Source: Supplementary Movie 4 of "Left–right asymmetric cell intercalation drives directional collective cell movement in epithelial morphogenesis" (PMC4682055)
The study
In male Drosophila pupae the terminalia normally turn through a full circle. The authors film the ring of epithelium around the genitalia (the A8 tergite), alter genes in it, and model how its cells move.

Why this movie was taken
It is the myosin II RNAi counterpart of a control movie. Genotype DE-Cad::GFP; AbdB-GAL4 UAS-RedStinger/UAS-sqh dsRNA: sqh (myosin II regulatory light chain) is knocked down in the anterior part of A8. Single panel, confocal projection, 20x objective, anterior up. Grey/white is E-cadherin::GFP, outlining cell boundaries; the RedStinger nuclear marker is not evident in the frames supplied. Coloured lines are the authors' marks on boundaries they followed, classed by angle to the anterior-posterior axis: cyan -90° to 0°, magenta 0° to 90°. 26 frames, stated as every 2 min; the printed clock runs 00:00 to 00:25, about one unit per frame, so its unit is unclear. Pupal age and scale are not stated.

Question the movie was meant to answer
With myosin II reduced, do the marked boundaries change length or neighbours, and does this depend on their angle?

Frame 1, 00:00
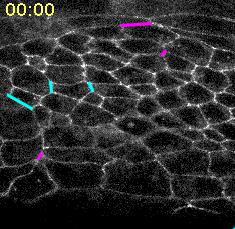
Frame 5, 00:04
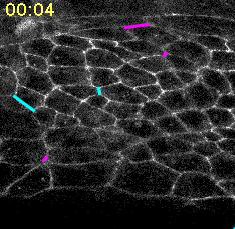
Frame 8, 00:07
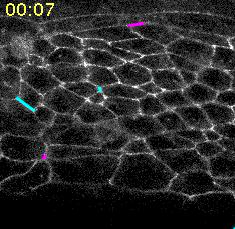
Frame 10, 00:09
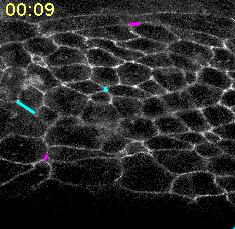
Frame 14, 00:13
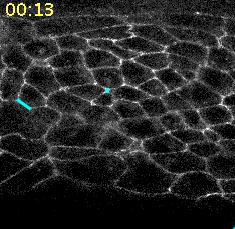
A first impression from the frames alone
Junction loss and junction growth come apart: one exchange shrinks in a few frames, then sits near a four-way vertex for the rest of the movie. The near-axial contact is gone by frame 5. From then to frame 26 its four cells meet at a bright E-cadherin knot or a very short transverse edge that never clearly lengthens. At the posterior 0° to 90° site a replacement edge is present about one frame after collapse, and at the 00:17 site it takes four to five frames. In other Drosophila epithelia, new-junction growth needs actomyosin activity that differs from the pull that shrinks the old edge. Reduced myosin may therefore spare collapse but make elongation unreliable, which could help explain poor sliding. Seen: the persistent knot and the unequal delays. Inferred: a resolution defect.

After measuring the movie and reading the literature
Slow neighbour exchange; no myosin effect shown
In one fly with reduced myosin II, one cell contact vanished quickly and its replacement was slow to appear but did grow, while in one normal fly 1 of 4 measured exchanges shrank back to a four-cell point, so a myosin-specific defect is neither shown nor excluded.

When two epithelial cells lose contact, four cells meet at a point before a new contact grows the other way. The first reader proposed that with myosin II reduced in A8a the loss step survives but the growth step fails. The tests this needs, many exchanges timed in several animals, myosin levels at the vertices, and ablation, cannot be run here: there is one movie per genotype.

What is seen. The marked edge shortens from 12 to 5 px in four frames and is gone at frame 5, leaving a bright E-cadherin knot. By seeded watershed the site is a four-way vertex in frames 5-11 (signed median -0.4 px). A transverse edge then grows: median 3.2 px in frames 12-19, 5.8 px in frames 20-26, at 0.42 px per frame (95% CI 0.25-0.55). A phantom shows edges read up to about 2.7 px too long. So the exchange is slow and its edge short, but it does not stall for the rest of the movie. The fast posterior site is confirmed: over 5 px one frame after the last mark and 23 px at the end.

The control, filmed in the same way, cuts both ways. One of 4 measured exchanges makes a 6-9 px edge and then returns to a four-way vertex for its last eight frames, so an unreliable new edge does not require myosin loss. Published control data agree: a collapsed junction stays short to 3000 s in Supplementary Fig. 4e, and a multi-cell vertex is present at 17 min in Fig. 3b. Against my reading, first delays in the 4 controls are 1, 1, 5 and 5 frames, all shorter than the RNAi site's 8; 3 of 4 controls end with longer edges; and a second near-axial RNAi site stays near four-way for about 9 frames, with an unvalidated measurement showing no new edge. Five control sites were not measured.

The contrast within the RNAi movie is hard to use. AbdB-GAL4 acts in A8a, not A8p, so the fast posterior site may lie at or beyond the knock-down border; it also differs in orientation and cell size.

The source reports fewer, unbiased exchanges after sqh RNAi, but no resolution times in what was read. The nearest opened paper shows failed and reversed exchanges in the normal notum, with more reversal after Rok RNAi; myosin-dependent new-edge assembly is known in the germband. What would be new is only a slower four-way stage in A8a. Verdict: ordinary variation is the likelier account (about 65%); a myosin effect is neither shown nor excluded (about 20%).

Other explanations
1. Myosin II loss slows new-edge appearance in A8a (about 0.2). For: 2 near-axial RNAi sites slower than 4 of 4 measured controls. Against: the posterior RNAi site takes 1 frame, and control mgD reverses. Choosing the site because it looked slow inflates the contrast.
2. Position or dose as a modifier: AbdB-GAL4 acts in A8a, not A8p, so the fast posterior site may lie outside or at the border of the knock-down. If so, it is no evidence against rival 1. Untestable: RedStinger is not visible.
3. Orientation and geometry as a contributor (about 0.3, overlapping): the slow sites are near-axial and must make transverse edges; the fast one is oblique among large cells. Not separable here.
4. A longer edge tilted out of the projection (about 0.1): in-plane edges of 2 px are detected in the phantom; tilt is untested.

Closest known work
Nearest, opened in passages: PMC5703647, pupal notum: exchanges are reversible, many four-way vertices fail to resolve, and Rok RNAi raises exchange frequency and the chance of reversal. Same: stalls and reversals in normal pupal epithelium, dependent on the actomyosin pathway. Differs: tissue and gene; exchange frequency rises there, falls in A8.
PMC4775222 (opened in passages): germband; Y-27632 disrupts rate and direction of new-interface assembly; after dorsal/ventral ablation, new edges collapse back. Differs: tissue and drug.
PMC11500814 (opened in passages): model of stalled and reversible fourfold vertices, citing 15-40 min persistence in the germband.
PMC6894751 (abstract only): Sidekick at tricellular vertices facilitates intercalation.
PMC4682055: the source, opened.
Left as new: only a possible slower resolution in A8a under sqh RNAi, seen at two sites in one animal.

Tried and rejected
A five-segment fit collapsed to zero length on plainly visible control edges; discarded. A nearest-vertex script crashed. The first seeded scheme merged cells at several controls (spurious 20-px values); only its near-axial and early cyB values are relied on. Its RNAi middle-site values (new edge 0.0 px in all 11 frames) go against my reading and are reported, but the seeds were never checked. Forced markers were kept after checking on visible cases and a phantom. cyB lengths above about 20 px may include neighbouring edges. Control mgC was ambiguous by eye; five other control sites were not measured (late, near the edge, or not tracked), so slow controls could be missed. Movie 5 was only viewed.

